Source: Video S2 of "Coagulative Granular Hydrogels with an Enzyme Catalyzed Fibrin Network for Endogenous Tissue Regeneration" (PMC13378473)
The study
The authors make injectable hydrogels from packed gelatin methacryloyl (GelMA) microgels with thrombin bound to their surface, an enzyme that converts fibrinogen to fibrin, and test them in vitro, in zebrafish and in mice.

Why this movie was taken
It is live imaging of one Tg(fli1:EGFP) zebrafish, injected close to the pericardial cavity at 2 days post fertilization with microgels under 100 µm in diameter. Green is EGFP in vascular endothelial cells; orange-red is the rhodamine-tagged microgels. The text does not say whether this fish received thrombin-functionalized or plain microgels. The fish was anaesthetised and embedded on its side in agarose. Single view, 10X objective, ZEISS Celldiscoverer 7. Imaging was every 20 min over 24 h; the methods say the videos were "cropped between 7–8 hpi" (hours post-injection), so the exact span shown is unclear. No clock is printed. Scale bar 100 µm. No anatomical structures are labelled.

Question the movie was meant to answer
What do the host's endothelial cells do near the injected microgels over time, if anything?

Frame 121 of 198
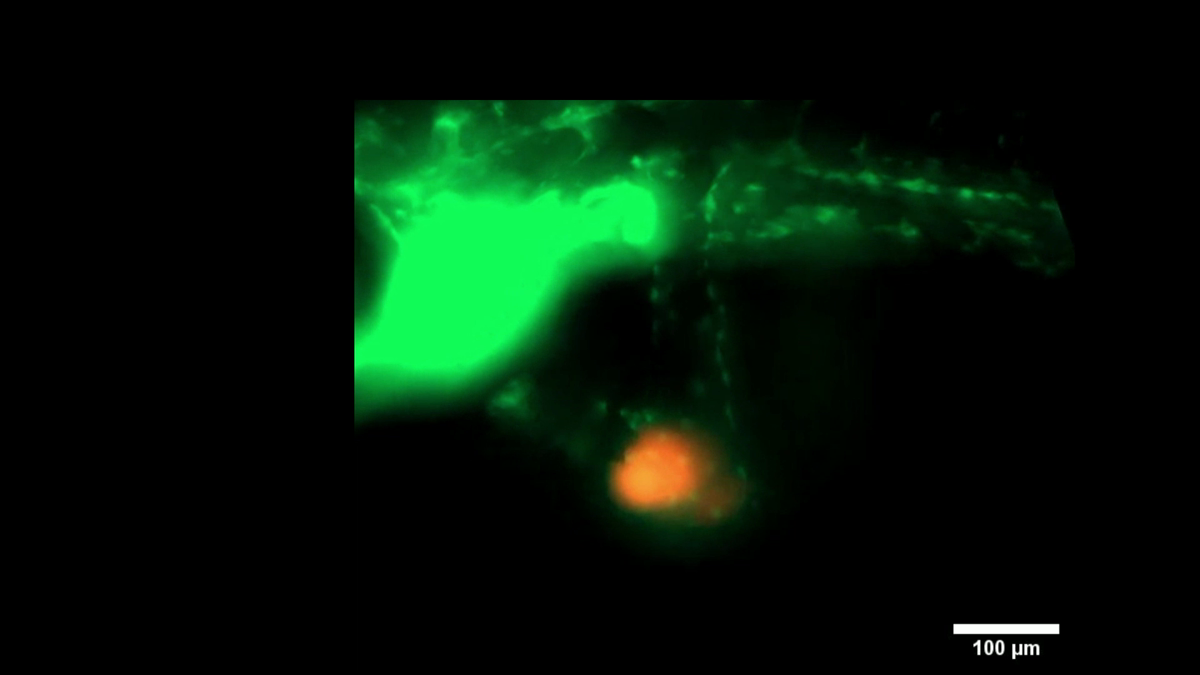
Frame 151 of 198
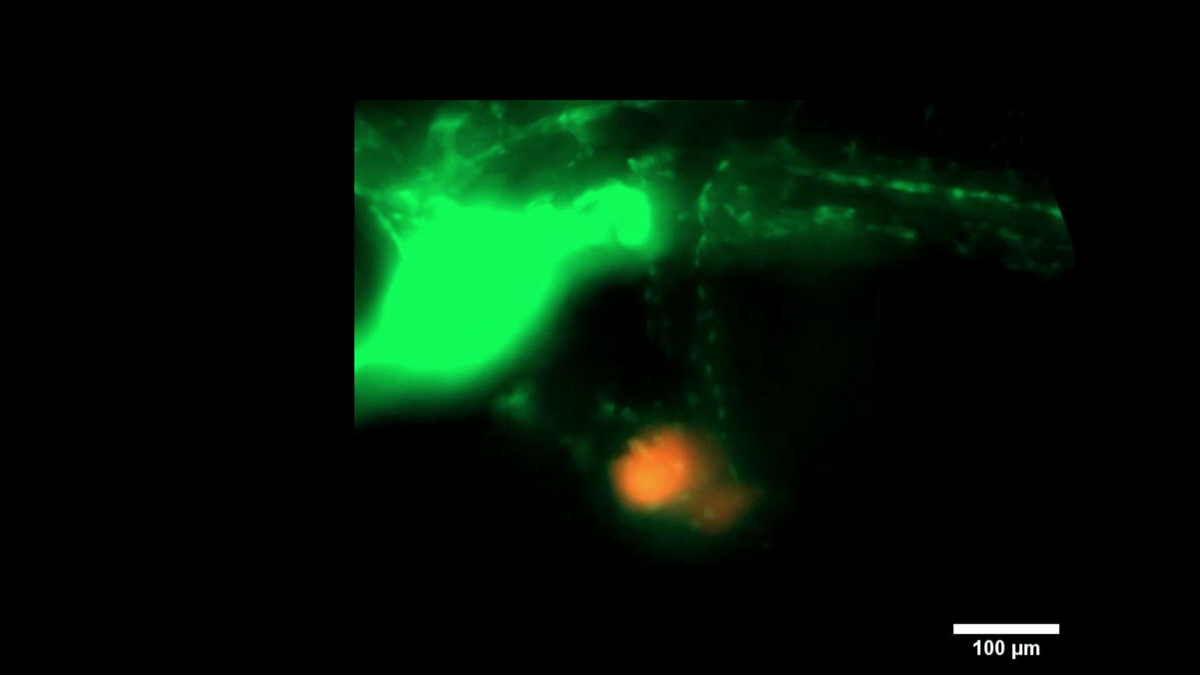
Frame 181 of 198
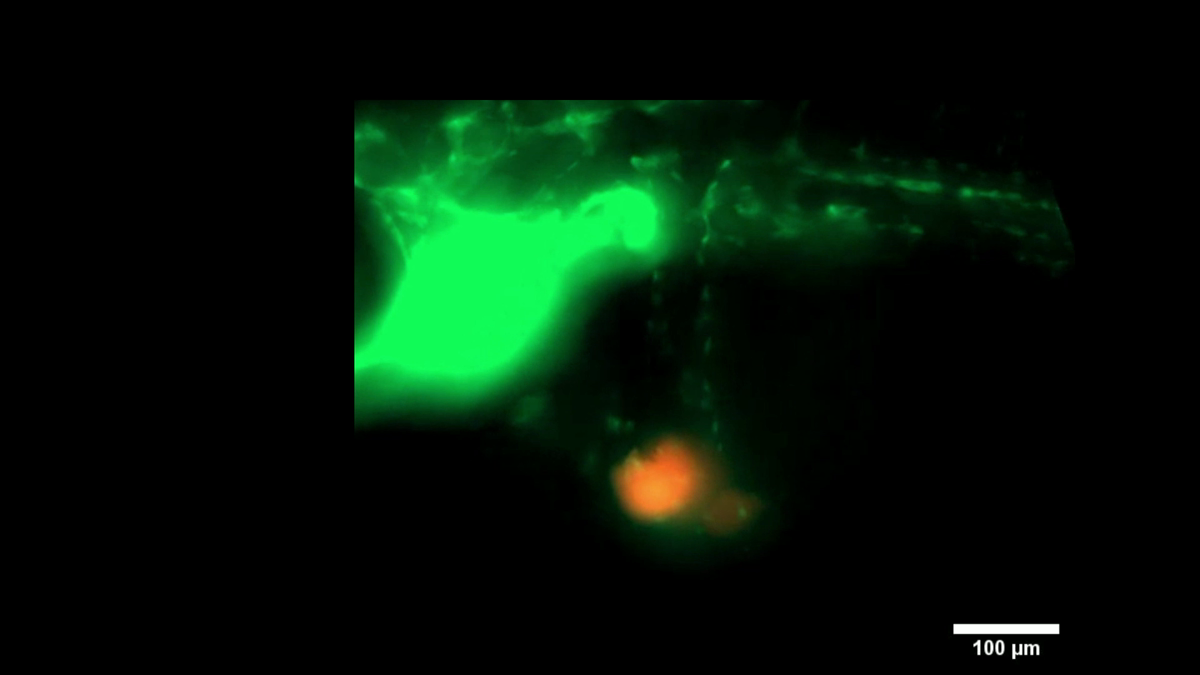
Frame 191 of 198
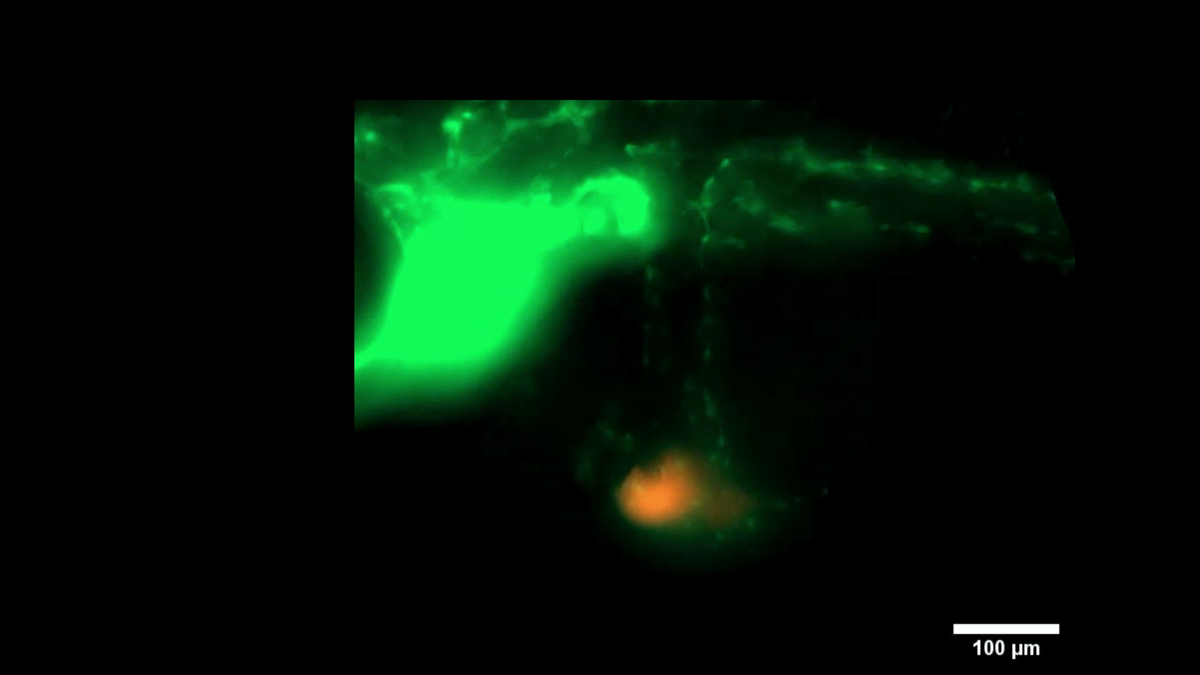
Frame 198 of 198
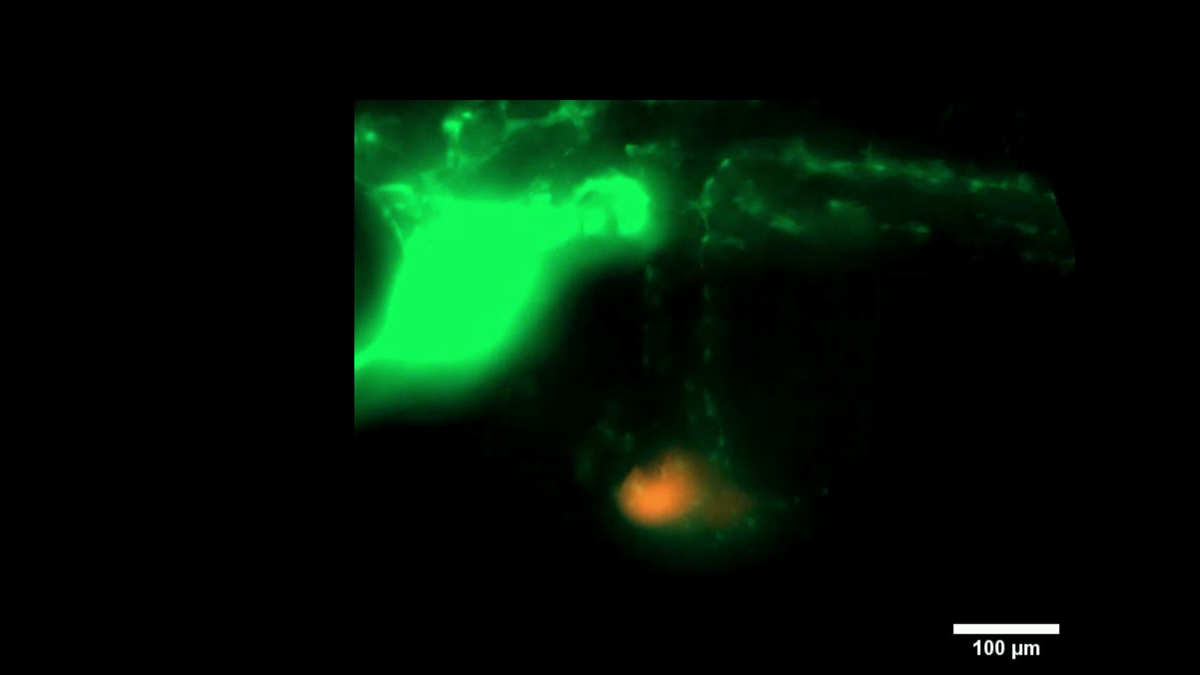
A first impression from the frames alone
The larger gel is lost as a toothed notch that deepens in one place, not as uniform shrinkage. Seen: the margin is smooth until about frame 91. It indents at about 102-121 where a small EGFP-positive cluster lies. By 136-181 it is a jagged bite with finger-like tongues of rhodamine between narrow gaps and faint EGFP-like streaks over them, and by 191 a wide concavity. The gel's centre stays bright, so bleaching or simple dissolution is a poor fit. Inference: cells could be cutting into the gel by local proteolysis or phagocytosis, the gel could be cracking, or an unlabelled branched cell such as a melanophore could be spreading over it and shadowing it. The toothed outline fits pigment-cell processes as well as it fits invasion. GelMA is known to be cleavable by matrix metalloproteinases. The step from 181 to 191 coincides with a shift of the whole view and should not be counted as erosion.

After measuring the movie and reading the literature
A moving dark bite in an injected gel
In each of two fish movies one injected gel bead seems to be bitten away from one side, but in this movie the first bite brightened again as the dark patch moved on, so a dark cell in front of the gel is slightly likelier here than cells eating it; neither was shown.

What would decide this, brightfield or a z-stack of the same fish, is not available, and I did not measure gel rotation. The cause therefore stays open.

The bite is real in the pixels of the one large gel, but it does not behave as described. The movie has about 20 separate images, each held for about ten frames. From frame 106 the upper-left edge loses signal in a toothed pattern. The right margin also draws in, smoothly and by nearly as much, so some general dimming or shape change goes on as well. The jump at 181-191 is a view or focus change and is left out.

The first reader saw a notch deepening in one place. After lining up the images on the lower-left edge, the notch travels. At its first site brightness fell from 191 to 101, returned to 189 by frame 176, then slipped to 162 at 186, while sites farther dorsal darkened. Material that has been eaten should not come back. Something passing in front of the gel, or the gel turning, could do this. Overall bright area did not recover.

Green haze just outside the gel, where there was no gel to lose, falls by about half beside the notch, at the same time as the notch and not clearly before it. Control directions change less. The dark patch begins where a bright EGFP spot had been, so EGFP tissue moving away would also explain it. A melanophore is plausible, since the Methods passages found name no pigment suppression, but none is seen.

The other fish movie shows one-sided loss in one of its two gels, which becomes a crescent. A dim disc of about the original outline remains, and the far-side glow at first stays level, as under an overlying cell. Yet round rhodamine-bright bodies lie in the dark part, the glow later falls, and Fig 7a shows red puncta around a plain gel at 48 h, as phagocytes carrying gel would give.

I put an overlying dark cell at about 45%, phagocyte removal at about 30%, rolling or deformation at about 15%, and endothelial cutting or cracking at about 5% each. These are judgements. Nothing shown requires endothelial invasion.

The paper uses the videos only for vessels near the gel; Fig 7b displays dark gaps without comment. The nearest opened work shows macrophages at sutures in zebrafish, not notched microgels. Until pigment is excluded, gel outlines in these two movies should not be read as degradation.

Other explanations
1. Removal by EGFP-negative phagocytes, probably macrophages, about 30%. For: round rhodamine-bright bodies in the S3 cavity (1 of 2 S3 gels); red puncta around the one MG gel shown at 48 HPI, not seen in the sham panel; S3 far-side halo later falls 27-40%, from 26 to 16-19, though bleaching fits too (green maximum 252 to 188). Against: re-brightening in the main movie; no macrophage reporter.
2. Gel rolling, tilting or being deformed, about 15%. For: the notch moves clockwise; the right margin retracts too. Against: the companion gel shifts only modestly in the contours, and a roll does not explain the haze drop. Untested: gel rotation itself.
3. EGFP-positive endothelial cells cutting in, about 5%. For: EGFP cells at the margin at 96-136 and pale streaks on the tongues. Against: the gaps themselves are EGFP-poor.
4. Cracking, about 5%. Against: cracks should not re-brighten.
5. Focus, bleaching or whole-gel dissolution causing the toothed notch, under 5%. They may explain the overall dimming and right-margin retraction.

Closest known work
PMC6899018 (opened by keyword passages), the nearest: foreign body response to sutures in zebrafish. Macrophages and neutrophils gather at the material and macrophages fuse; larval fusion was imaged. Same: host cells acting at an implant in live fish. Different: sutures, mostly adult fish over days to weeks, no microgel outline being notched. What would be left as new is local carving of a GelMA microgel within hours in a larva, which is untested here.
PMC5512621 (search abstract only): review of macrophages and giant cells degrading biomaterials.
PMC9011108 (search abstract only): proteinase breakdown of gelatin microspheres, not live fish.
No listed search result showed a microgel being notched in a live larva or pigment cells mimicking erosion; the searches cover only titles and abstracts of open papers.

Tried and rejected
Interior red as gel mass: rejected, clipped. Inner-notch green as a shadow test: rejected, the orange display colour adds green; haze outside the gel was used. A haze lead of one time point before the notch: withdrawn, within earlier variation. Steady lower-left arc as proof that the rest of the gel is unchanged: withdrawn, partly by construction, and the right margin retracts. S3 left haze: uninformative, at a floor of about 21-25. S3 far-side halo: level at first, falling later, ambiguous with bleaching. Frames 191-198: excluded, view/focus step. Gel rotation: not measured. First crop missed the gel.

